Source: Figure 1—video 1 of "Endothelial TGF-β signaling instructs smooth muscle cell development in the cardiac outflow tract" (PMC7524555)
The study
The authors make zebrafish lacking the TGF-β receptor Alk5 (both paralogs, alk5a and alk5b) and examine the heart, especially the outflow tract (OFT), the region that connects the ventricle to the great arteries. They film live larvae and compare genotypes.

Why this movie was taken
It is the wild-type (alk5+/+) reference, a Tg(kdrl:EGFP) larva at 78 hours post-fertilization. EGFP marks endothelial cells, including the inner lining of the heart, shown here in white on black; other tissues are not labelled. Single panel, single confocal plane of the beating heart, ventral view, larva held in agarose. Printed labels: OFT, outflow tract; V, ventricle. The methods give spinning-disk acquisition at 100 frames/s (10 ms exposure) for 150 frames, about 3–4 heartbeats; the file has 179 frames, some repeated, and no printed clock. Scale bar 20 µm.

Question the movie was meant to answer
How do the shape and width of the outflow tract behave over the heartbeat in a wild-type larva?

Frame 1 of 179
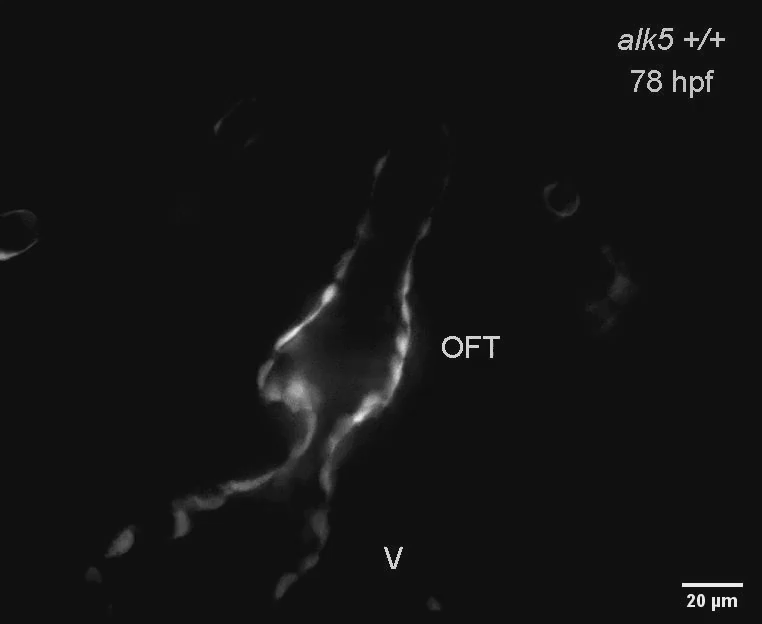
The heart's outlet is already distended in this first frame. Ventricular cardiomyocytes, unlabelled here, contract to push blood through the outflow tract (OFT) toward the great arteries. The kdrl:EGFP endothelium lines this path, so its two walls trace the lumen edge in this plane. From other work, the zebrafish OFT is becoming the bulbus arteriosus, an elastic chamber whose wall gains smooth muscle and elastin-rich matrix. It swells as the ventricle ejects and recoils afterwards, smoothing flow to the gills. The wall must therefore yield to each pulse without overstretching. TGF-β signalling through Alk5 is the pathway under test, and this wild-type larva sets the normal range of expansion and recoil.

The OFT is now pear-shaped, about 40 µm across at its widest and tapering toward the arteries, while the junction with the ventricle is only about 5–7 µm wide. Endothelial cells are stretched thin along part of the OFT wall, but thicker and brighter where it folds in just above the junction, probably near the future OFT valve. A full OFT above a narrow neck would fit late ejection or the start of ventricular relaxation, but one frame cannot fix the phase, and too little of the ventricle is in view to judge its volume.

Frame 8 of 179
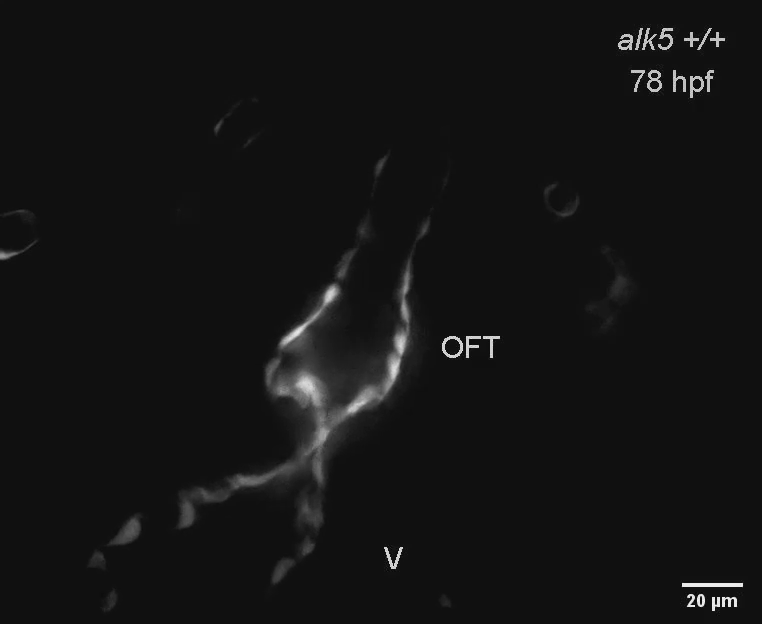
The ventricle's outlet is pinching shut, probably at the end of ejection, so blood already in the OFT cannot easily fall back. The two endothelial walls of the neck approach steadily, then meet and stay in contact in this plane, closing the earlier 5–7 µm gap within about 70 ms at most. The visible ventricular endocardium also shifts inward and toward the outlet, which suggests the unlabelled myocardium is still shortening and strengthens the late-ejection reading over relaxation.

Contraction of the muscle around the junction, reached last by the wave sweeping the ventricle, would squeeze the neck like a sphincter. Passive collapse as pressure falls could contribute, and one plane cannot prove a complete seal. Above the neck, the OFT has narrowed by only about 2–3 µm, mostly near its base, so it remains largely distended. It is probably starting to drain toward the arteries, though blood flow itself is unlabelled.

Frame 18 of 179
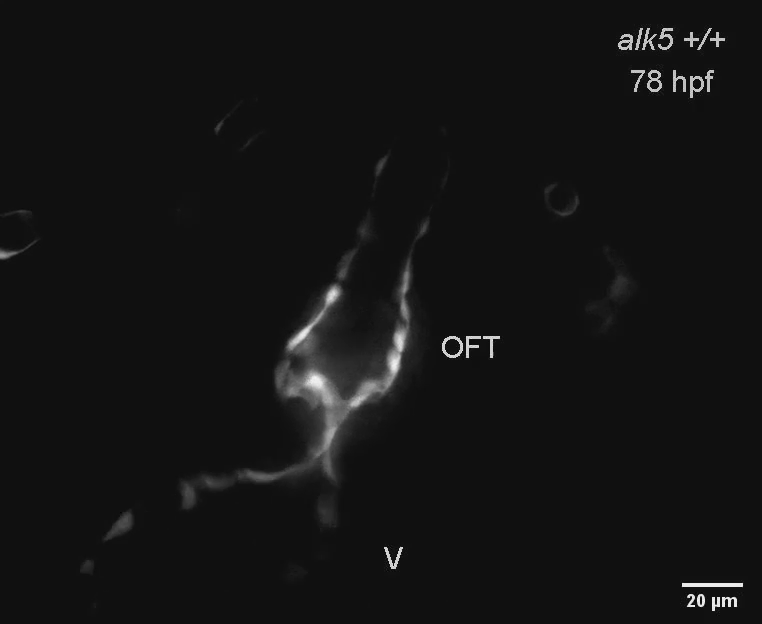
The ventricle appears to finish contracting and begin relaxing while its outlet stays shut. One ventricular wall continues moving inward for most of the interval, then reverses within the last 20–30 ms and swings outward near the neck; cells farther down fade from the plane as the chamber moves. This supports the earlier late-ejection reading.

The endothelial walls of the neck stay in contact. The closed segment grows from about 6 to 9 µm, mostly toward the OFT, as the folded endothelium at its base draws together; it then shortens slightly when its ventricular end splays with the first outward swing. Late contraction of junctional muscle may maintain the closure. As ventricular pressure falls, higher OFT pressure could also press the walls or developing valve folds together, limiting backflow.

The OFT narrows by another 3 µm or so, mainly where one wall bulges near the base, while its arterial end barely changes. With the inlet apparently closed, this slow, uneven recoil probably pushes blood toward the arteries, although movement through the plane could contribute.

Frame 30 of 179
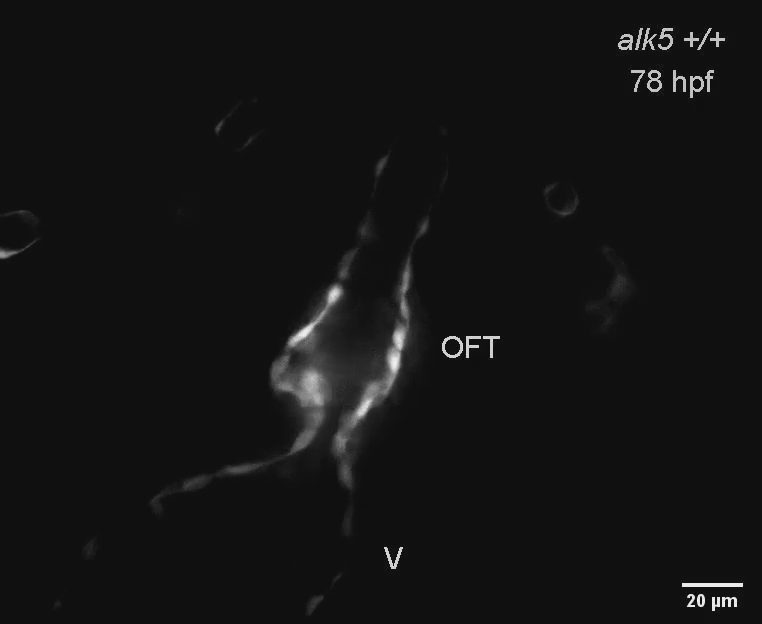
The ventricle refills behind a shut outlet, and the outlet reopens just as this expansion ends. In the first 40 ms or so the visible endocardial walls swing apart and their cells thin, as lengthening myocardium would make them. The visible chamber then barely grows, and its far lining drifts a few micrometres away from the OFT, probably as the unseen atrium tops it up. Meanwhile the endothelial contact in the neck peels from the OFT side. A slit runs right through at about two-thirds of the interval and widens to roughly 5 µm within some 40 ms.

As the gap widens, one ventricular wall reverses and moves inward by about 4 µm. Opening therefore more likely marks the start of the next contraction than continued relaxation. Rising ventricular pressure would push the neck apart, perhaps after junctional muscle has let go; neither is reported here. In the paper's brightfield film of this larva, blood enters the OFT from a full ventricle as the neck opens, so this is probably the ejection path rather than a route for backflow. The folds remain short, thick mounds, like the OFT cushions described by 72 hpf (PMC6779468).

The OFT stops narrowing early in the interval and holds. Its base then widens by 1–2 µm in the last 20 ms, the first hint of a new pulse.

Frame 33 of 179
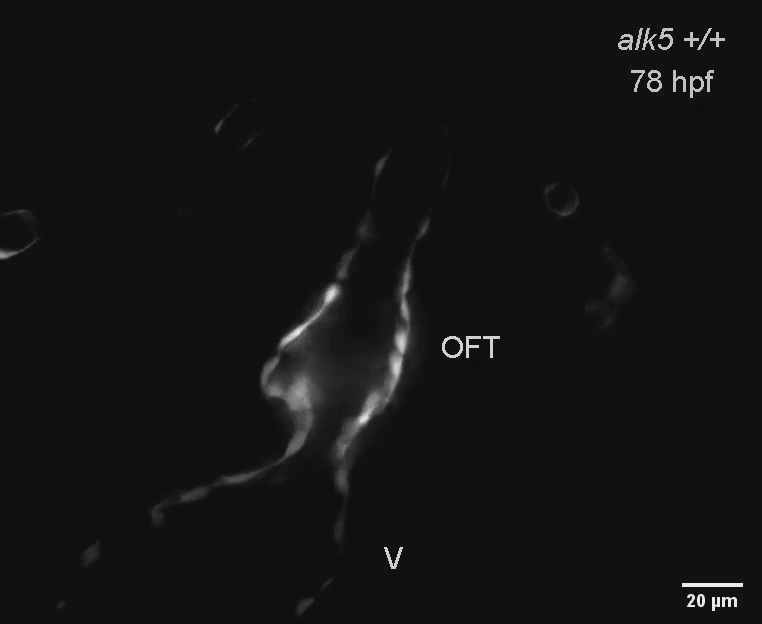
The OFT widens abruptly as the ventricle, still near its fullest, begins to contract and probably to eject. Its outlet opens from about 5 to 9 µm within 30 ms. The opening is lopsided: one endothelial wall, with its thick fold, swings away, while the opposite side of the neck hardly moves. Both visible ventricular walls move inward by about 2–3 µm, one of them by shifting away from the OFT, so the chamber is already shrinking slightly rather than expanding. Cells at the far side have stopped drifting outward, so a small shift of the whole heart may still contribute.

The OFT base widens by about 3.5 µm as its bulging wall travels with the fold. The middle of the OFT widens by about 2 µm and the arterial end by about 1 µm. Widening that reaches along the chamber fits an arriving pulse better than pulling on the base alone, although traction from the moving neck could add to it near the fold. With the ventricle contracting behind it, the open neck is an outflow path, and its separated folds need not seal at this moment.

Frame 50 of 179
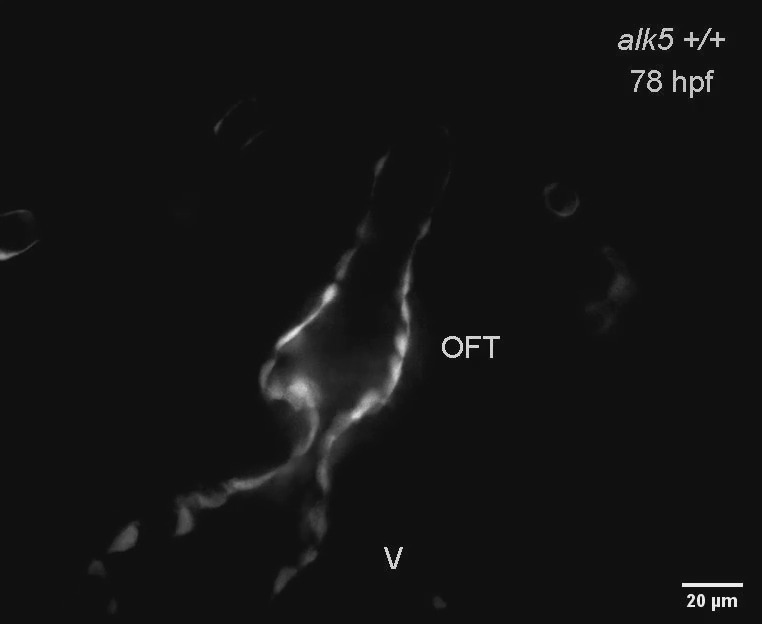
The ventricle contracts throughout this interval and probably ejects into the OFT through an outlet that stays open. Its visible endocardial walls draw in by roughly 6–12 µm, and the visible chamber loses almost half its area. The cells lining one wall bunch into shorter, thicker, buckled shapes. Such crumpling fits endothelium carried passively by shortening myocardium better than a sideways shift of the whole heart, although cells also move into the plane.

The neck stays about 9 µm wide for the first 50 ms or so, then narrows steadily to about 2 µm as both its walls move in. That lag supports contraction reaching the junction last. The OFT gains its last 1–2 µm early in the interval, holds near its fullest for about 50 ms while the chamber keeps shrinking, and begins to narrow again as the neck closes down. Inflow therefore probably balances drainage to the arteries for a time, or the wall resists further stretch. A full OFT above a narrowing neck recalls the movie's opening frames, strengthening their late-ejection reading.

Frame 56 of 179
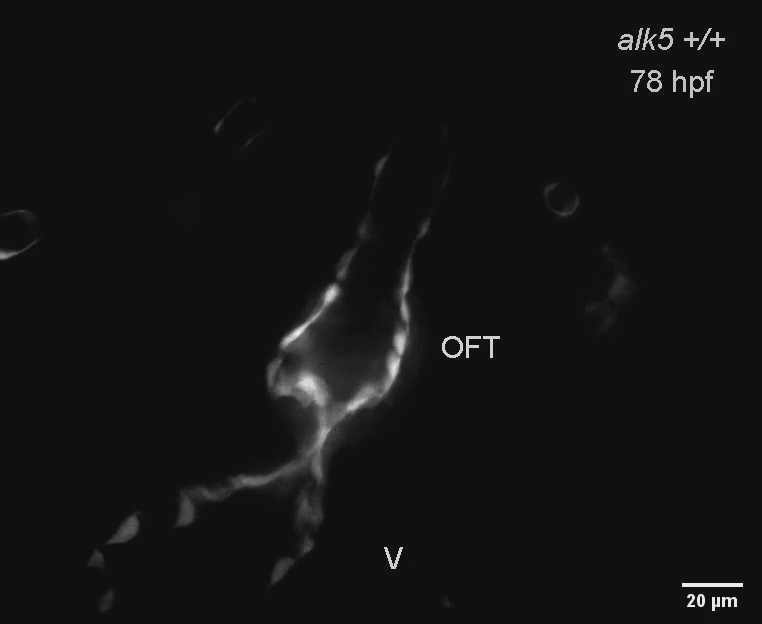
The contracting ventricle has shut its outlet again, probably ending this beat's ejection and trapping the pulse in the OFT. Both endothelial walls of the neck move inward, closing the last 2 µm within about 40 ms at most; the contact then holds. Motion from both sides fits a ring of junctional muscle squeezing the neck better than one wall being pushed across. The nearby ventricular endocardium still creeps inward and toward the outlet by about 2–3 µm, so closure again comes before relaxation, and the thick folds above it need not meet for the neck to shut.

The OFT, which had begun to shrink as its inlet narrowed, now narrows faster, by roughly 3 µm at its bulging base, while its arterial end barely changes. Drainage probably now exceeds inflow, although traction from the closing neck could also draw the base in. This repeats the movie's first closure about 46 frames later, or roughly 0.39 s of heart time, supporting that late-ejection reading as a regular cycle.

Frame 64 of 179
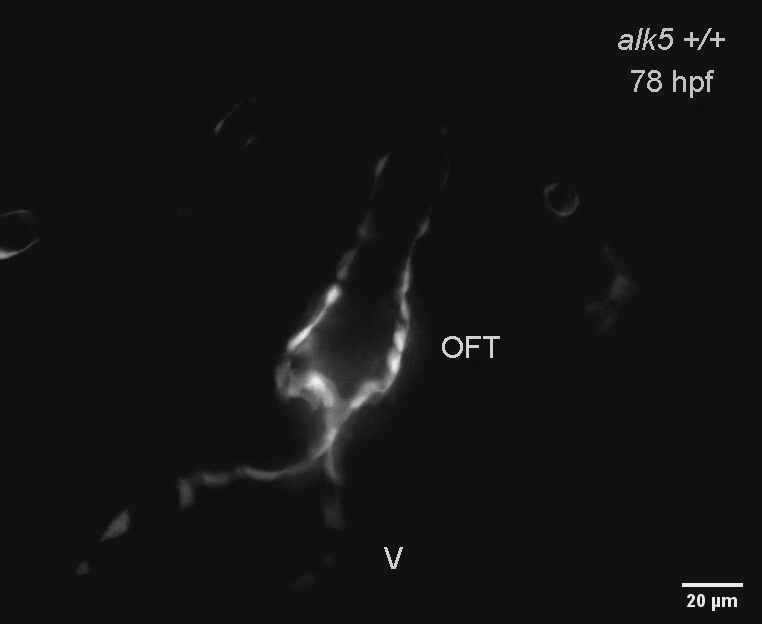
The ventricle finishes contracting and begins to relax while its outlet stays shut, as in the previous beat. Its walls change little at first, with cells lining one wall still creeping inward. In the last 20–30 ms that wall swings outward by roughly 7 µm, while the crumpled endothelium opposite straightens and thins. That smoothing suggests the unlabelled myocardium is lengthening and re-stretching its lining, although some cells also leave the plane.

The endothelial walls of the neck stay in contact as the neck shifts sideways by about 3 µm. Their contact begins to splay at its ventricular end, so the chamber probably relaxes before the junctional muscle releases.

The OFT narrows steadily by another 3 µm or so at its bulging base, with little change at its arterial end. Because this begins before the neck's rapid shift, it fits elastic recoil with drainage toward the arteries better than traction from the ventricle, which I raised earlier, although traction may add to it late.

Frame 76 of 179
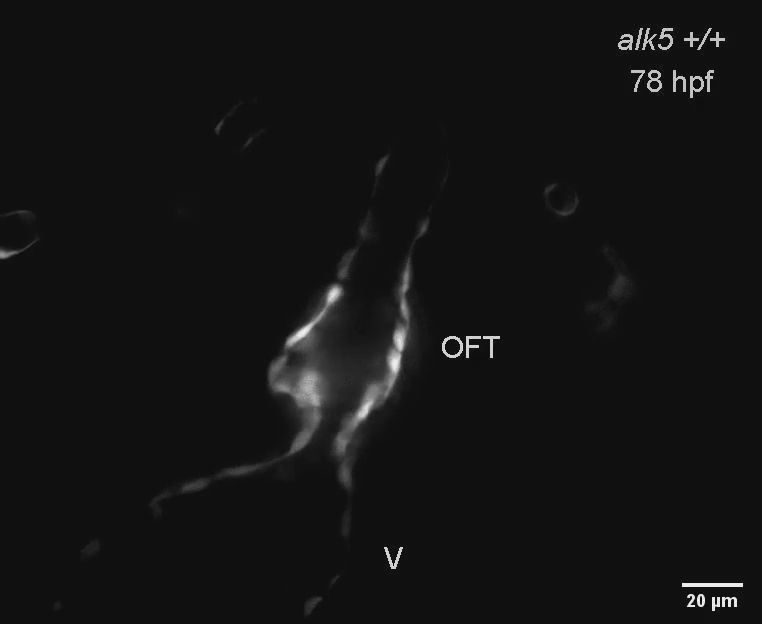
The ventricle finishes refilling behind its closed outlet, which reopens as expansion ends and the next contraction probably begins. One ventricular wall swings outward by about 7 µm in the first 50 ms while its opposite endothelium straightens and spreads, consistent with re-lengthening myocardium. The visible chamber then stays almost constant. In the last 30 ms the outward-swinging wall reverses and comes back by about 5 µm.

The neck stays closed for roughly the first 50 ms. The endothelial contact then peels apart from the OFT side, the last touching point lying at its ventricular end, before the gap jumps from about 1–2 to 6–7 µm within roughly 20 ms. The splaying I noted at the ventricular end therefore did not lead the opening. Junctional muscle probably releases last near the ventricle, and rising ventricular pressure could then force the slit wide.

The OFT stays at its narrowest until the neck parts. Its bulging base then widens by 2–3 µm, almost all in the last 20 ms, and its flat floor becomes a funnel as the folded endothelium is drawn toward the ventricle. The arterial end changes by less than 1 µm. Coming with the wall's reversal, this looks like the front of a new pulse, helped perhaps by the base being pulled open.

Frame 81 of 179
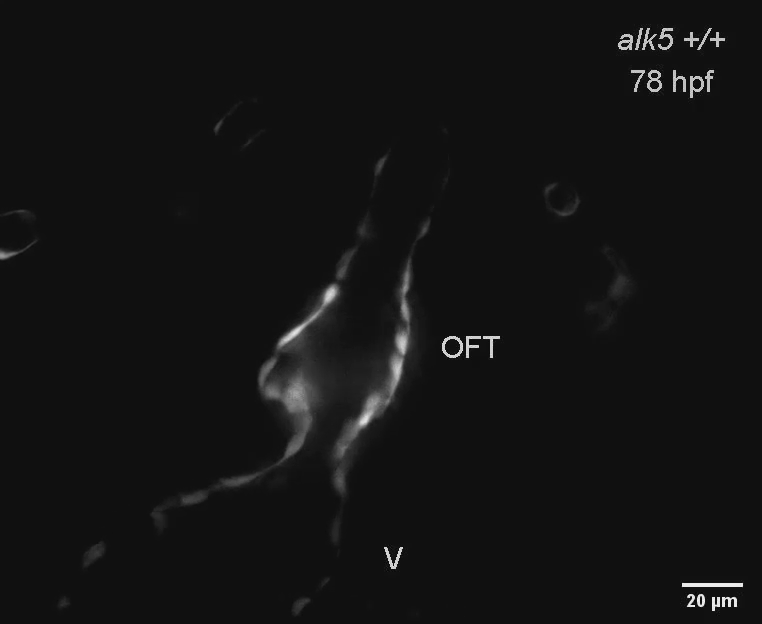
The ventricle is contracting, and the OFT takes up most of its new pulse as its inlet widens from about 6–7 to 10 µm within roughly 50 ms. Most of that motion belongs to one side, where the endothelial fold and bulging base swing outward together by about 3 µm, faster at first and then slowing; the opposite side of the neck hardly moves. The OFT base grows about 4 µm, to roughly 44 µm across its axis.

The widening reaches beyond the fold: the stretched endothelium toward the arteries shifts out by 1–2 µm, and the opposite wall by about 1 µm. That favours inflow over pure traction, though the moving neck may still pull on the base.

The two visible ventricular walls converge by about 3–4 µm each, one moving away from the OFT and the other sideways, and the visible chamber loses nearly a tenth of its area. Their lining stays smooth and thin, so shortening next to the outlet is still slight. The same pattern appeared one beat earlier. Parts of the ventricle outside the field may be shortening more, because contraction is known to sweep toward the outlet.

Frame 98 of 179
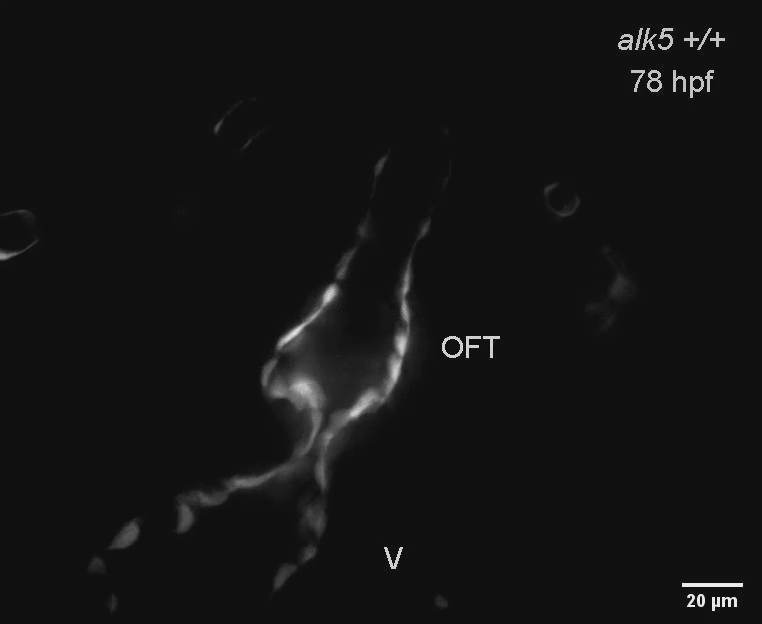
The ventricle keeps contracting and probably ejecting through an outlet that narrows late. The endocardium, already converging at frame 81, draws in by a further 6–12 µm on the visible walls. The lining that was smooth and thin bunches into short, thick, buckled cells, as expected if the unlabelled myocardium has shortened, although some cells also enter the plane.

The neck narrows slowly at first, then falls from about 7 to 1 µm in roughly the last 80–90 ms. Both of its walls move in, so the squeeze again looks ring-like, with the junction contracting last.

The OFT gains only about 1 µm more, holds near its fullest while the chamber keeps shrinking, then gives back about 2 µm as the neck closes and its funnel-shaped base flattens. Most of its widening therefore came at the start of ejection. Afterwards inflow and drainage probably balance, or the wall resists further stretch; without flow or pressure data, these cannot be separated.

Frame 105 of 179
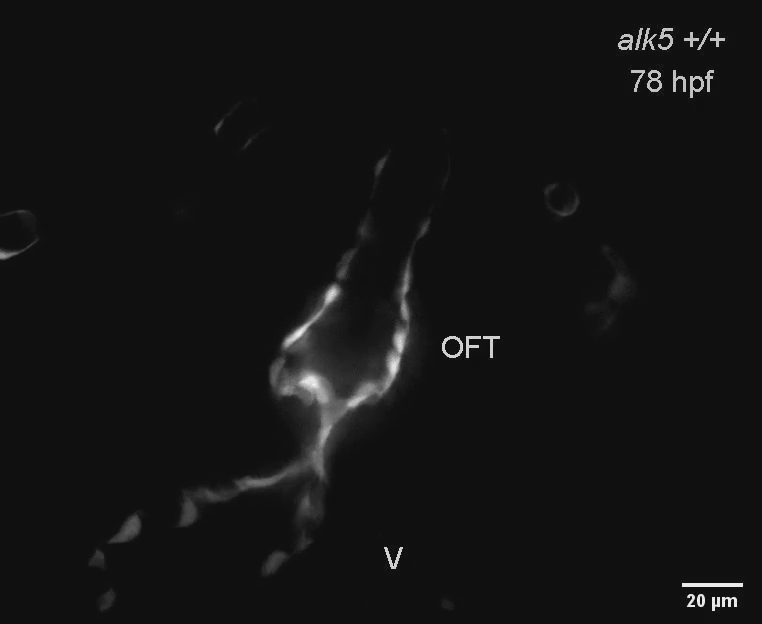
The ventricle shuts its outlet for the third time, probably ending this ejection. The last gap of about 1 µm closes within about 10–20 ms, roughly 46 frames after the previous closure, so the cycle is repeating regularly. The endothelial walls first touch partway along the neck; the contact then lengthens to roughly 10–15 µm, toward both ends but most clearly toward the ventricle, as one chamber wall is drawn against the other side. A contraction wave travelling simply from ventricle to OFT should zip the neck the other way, so the muscle probably squeezes its narrowest part first while the shortening chamber gathers in tissue below. The visible endocardium still creeps inward and toward the outlet by about 2–5 µm, with its cells still bunched, so relaxation has not visibly begun.

The OFT, already shrinking slightly as the neck narrowed, loses about 3 µm once its inlet closes, mainly at the bulging base, while its arterial end holds. This again fits recoil and drainage without inflow, although the closing neck may also pull on the base.

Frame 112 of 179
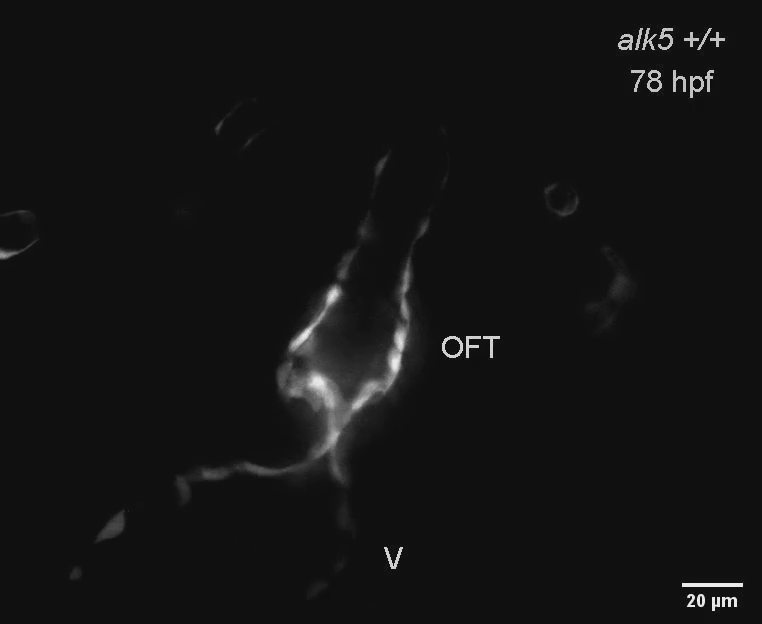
The ventricle passes from the end of contraction into relaxation while its outlet stays shut, for the third beat. For roughly the first 40 ms its endocardium still creeps inward and toward the outlet. Over the next 30 ms one wall swings outward by about 8 µm near the neck, and the buckled lining opposite straightens and thins, as expected if the myocardium is re-lengthening, though some cells fade from the plane.

The endothelial contact unzips from its ventricular end, shrinking from roughly 15 to 8 µm, while the part nearest the OFT holds. The lost stretch was therefore probably chamber wall gathered together by contraction, and what remains is the junction proper, whose muscle seems to relax later.

The OFT narrows steadily by another 2–3 µm at its bulging base, and its arterial end barely changes. Because this begins before the ventricle reverses, recoil and drainage remain the likelier cause, although the neck's late sideways shift of about 3 µm may pull the basal fold along.

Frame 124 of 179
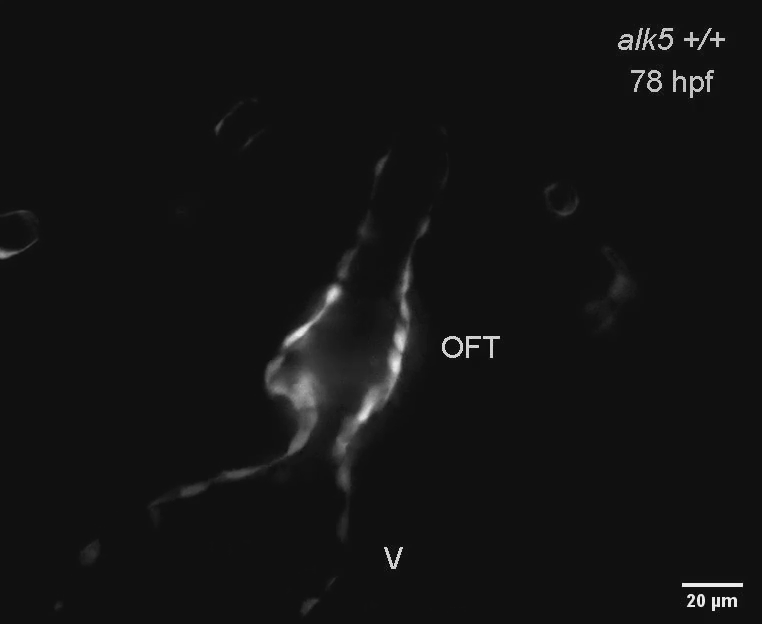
The ventricle finishes relaxing, and its outlet reopens for the third recorded time, in two steps that straddle the start of the next contraction. One ventricular wall swings out by about 3 µm more, then holds, while the endothelium opposite straightens and spreads, as if stretched by lengthening myocardium. The neck stays closed for roughly the first 50 ms, its contact peeling from the OFT side. A slit no wider than 1–2 µm then appears while the OFT base does not move. Junctional muscle therefore probably lets go first.

The gap then jumps from about 3 to 8 µm within roughly 20 ms, with both neck walls parting and the thick fold and bulging base moving out together by about 3 µm. At the same time the wall that had swung out comes back inward by about 6 µm and the one beside the basal bulge moves inward by 2–3 µm, so the chamber has probably begun to contract and drive this step. Far cells still drift outward by a few micrometres, so a shift of the heart, or late filling there, may overlap with it. The middle of the OFT widens by 2–3 µm and the opposite wall and arterial end by less than 1 µm, which leaves room for some pulling at the base as well as inflow.

